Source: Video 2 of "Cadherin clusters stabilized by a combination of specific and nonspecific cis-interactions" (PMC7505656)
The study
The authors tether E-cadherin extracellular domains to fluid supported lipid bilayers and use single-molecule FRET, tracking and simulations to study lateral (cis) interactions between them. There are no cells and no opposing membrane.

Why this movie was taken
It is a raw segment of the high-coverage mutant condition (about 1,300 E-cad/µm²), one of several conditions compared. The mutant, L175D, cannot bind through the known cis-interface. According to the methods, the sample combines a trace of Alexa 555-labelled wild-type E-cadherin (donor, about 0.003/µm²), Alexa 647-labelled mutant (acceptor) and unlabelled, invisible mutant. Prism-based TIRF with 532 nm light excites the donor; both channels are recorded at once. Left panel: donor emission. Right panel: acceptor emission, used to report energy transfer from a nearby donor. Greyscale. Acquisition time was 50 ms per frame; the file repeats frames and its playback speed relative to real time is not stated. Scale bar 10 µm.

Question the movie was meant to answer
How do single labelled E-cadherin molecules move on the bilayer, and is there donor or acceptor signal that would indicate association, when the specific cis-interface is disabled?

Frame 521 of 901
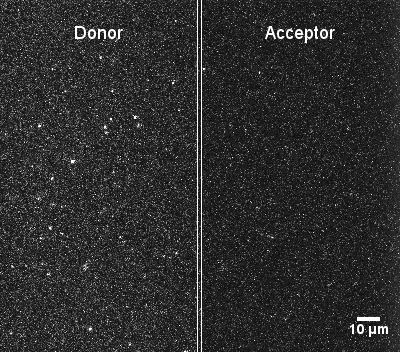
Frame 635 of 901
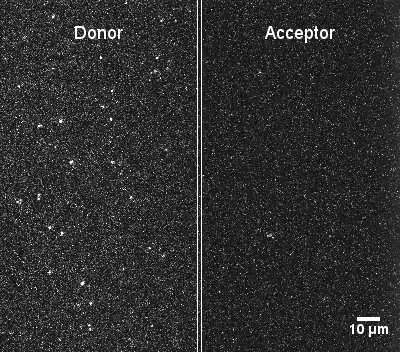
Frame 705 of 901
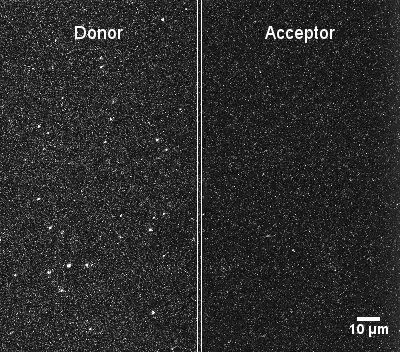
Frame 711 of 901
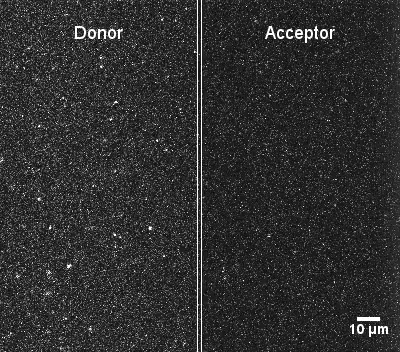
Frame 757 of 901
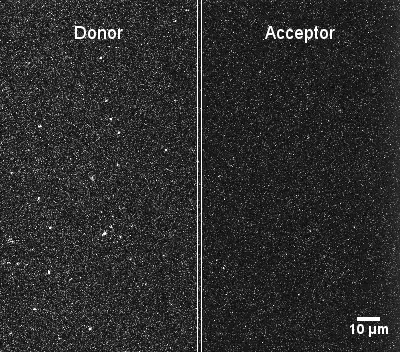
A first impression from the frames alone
A long-held donor lets go, travels micrometres, then stays confined in the same neighbourhood. Seen: the donor keeps one site from the start with only a small creep. It leaves at about frame 525, moves up to about 8 µm, then wanders within roughly 6 µm until the end without joining the fast pool, and shows no acceptor signal beyond leakage. Inference: a simple release from pinning should give fast diffusion. Slow, returning motion suggests a soft trap, a membrane patch with different fluidity, a partly freed tether, or a complex dragged by unlabelled mutant. This held-to-slow transition is not predicted by a two-state fixed/mobile picture.

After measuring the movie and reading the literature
Freed donor moves fast and lingers nearby
In one event, a fluorescent cadherin spot that had sat almost still for 17 s left its site just as a second spot came within about 2 µm, and one spot (which of the two cannot be told) then roamed a few-micrometre patch for 12 s at normal single-molecule speed, staying closer than free diffusion usually would for a cause not tested.

What cannot be tested comes first. The spot's identity across frames 521-533 is ambiguous, the bilayer in that patch was not imaged, and this is one event: 1 of 26 held spots that ended in this movie gave a long track that travelled micrometres.

Seen: a donor near (104,127) px is held for about 17 s, creeping ~1.6 µm while neighbours stay fixed. It leaves at about frame 527. One continuous spot then travels ~9 µm in 2.3 s and wanders about a centre ~10 µm away until the end.

The reading of slow motion fails. The period-3 step pattern shows 50 ms frames padded for real-time playback. On that clock the spot diffuses at 2.8-3.0 µm²/s, the upper quartile of mobile tracks here, near the paper's fastest mutant component, 2.3, and its monomer friction peak. It has joined the fast pool. A viscous patch, half-freed tether or dragged complex should slow it and are disfavoured. The paper's filtered ensemble mean is lower, 1.24, which makes this donor fast, not slow.

The release is not clean. A second spot appears 2.2 µm away in frame 521, one spot shows in 529, and two emerge by 533-535. Linking assigns the wanderer to the newcomer. Release, exchange and splitting of a bright pair are not separable; saturation prevents counting molecules.

The lingering is the part that resisted. For the whole released track it is marginal (p 0.084 and 0.037). Correcting for choice of start leaves p 0.004-0.016, which counts against chance. It is also 1 of 1 long mobile tracks in the movie. On the other side, the track was picked because it lingered, no other molecule tested the patch, steps show no clear return signal, lipid tracks are seldom restricted (1 of 25), and FRAP shows a continuous fluid bilayer. I give a real restriction ~35%; its cause is untested.

No FRET beyond leakage is shown before or after release.

A search that finds this event gives one plausible held-to-mobile case in Video 3 and none in Videos 1, 4 and 5; another flagged one such switch among lipids. The source attributes immobile or highly confined donors to bilayer defects and plots the reverse transition. Switching, lingering and immobile molecules in supported bilayers are already published (PMC4021860). This is a single new case of a known kind. Repeated tracks across the patch in the raw recording would decide the corral.

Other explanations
1. Real corral with a fluid interior, radius ~3-5 µm: ~35% (included in the 85%). For: corrected p 0.004-0.016. Against: whole-track p 0.037-0.084; no other mobile track of >=5 points lingered in the zone, so it is untested by others; control lipid tracks show Rg p<0.05 in 1 of 25; FRAP shows a continuous fluid bilayer, mobile fraction >0.95, though FRAP could miss a sparse patch. 
2. Identity exchange (sub-question, ~40%): the held donor left by (100,138) and the newcomer is the wanderer. For: checks. Against: nothing marks the two apart, and the held spot is still bright in 521-525. 
3. Held pair or aggregate that split (sub-question, ~15%). For: flux ~1,850 to ~1,400 and two spots emerge. Against: static spots alone span 1,340-2,010; blur and clipping lower flux; SNR 12.6 when the second spot appears. 
4. Patch of lower fluidity, partly freed tether, or complex dragged by unlabelled mutant: ~5%. Each predicts slow local motion; D is at the fast end. 
5. Stitching of several donors during 535-901: ~5%; SNR >5 in every kept frame with small steps. 
6. Other, or clock/scale error: ~5%. Stage drift and repeated frames are excluded as a cause.

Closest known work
Nearest opened: PMC4021860 (TrackArt, opened): single molecules in mica-supported bilayers switch between fast and slow diffusion, stay in regions longer than Brownian expectation, and some are immobile throughout, attributed to membrane defects or surface adherence. Same: all three behaviours. Differs: probe, support, scale. Left as new: only one long-held cadherin site losing its donor and one fast donor lingering over several µm. 
PMC7505656 (source, opened): same sample, immobile or highly confined donors at defects, one mobile-to-confined trajectory; no release event or long-time confinement test found. 
PMC11957375 (opened): lipid mobility in supported bilayers, including DOPC, is heterogeneous over orders of magnitude; a confinement plateau at ~250 nm in phase-separated membranes; no pinning and release of a protein. 
PMC5691105 (search summary only): GPI-anchored proteins in cells show transient immobilisation for seconds.

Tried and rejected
Slow diffusion after release: rejected. Lingering explained by choice of segment alone: not supported, since correction over six starts leaves p 0.004-0.016; selection of the track by the reader remains uncorrected. Return-to-centre step correlation: lag-1 about +0.2, as motion blur gives; later lags only weakly negative, -0.02 to -0.13, so no clear restoring signal. Held-state FRET: a co-moving acceptor line was seen, but its ratio 0.133 lies within static-spot leakage; the higher first estimate used fixed registration. Traffic through the zone: only 11 kept frames with a spot before release and no other mobile track of >=5 points, so mapping is not possible. First switch search missed the target and was replaced by one that finds it. A first registration script failed.

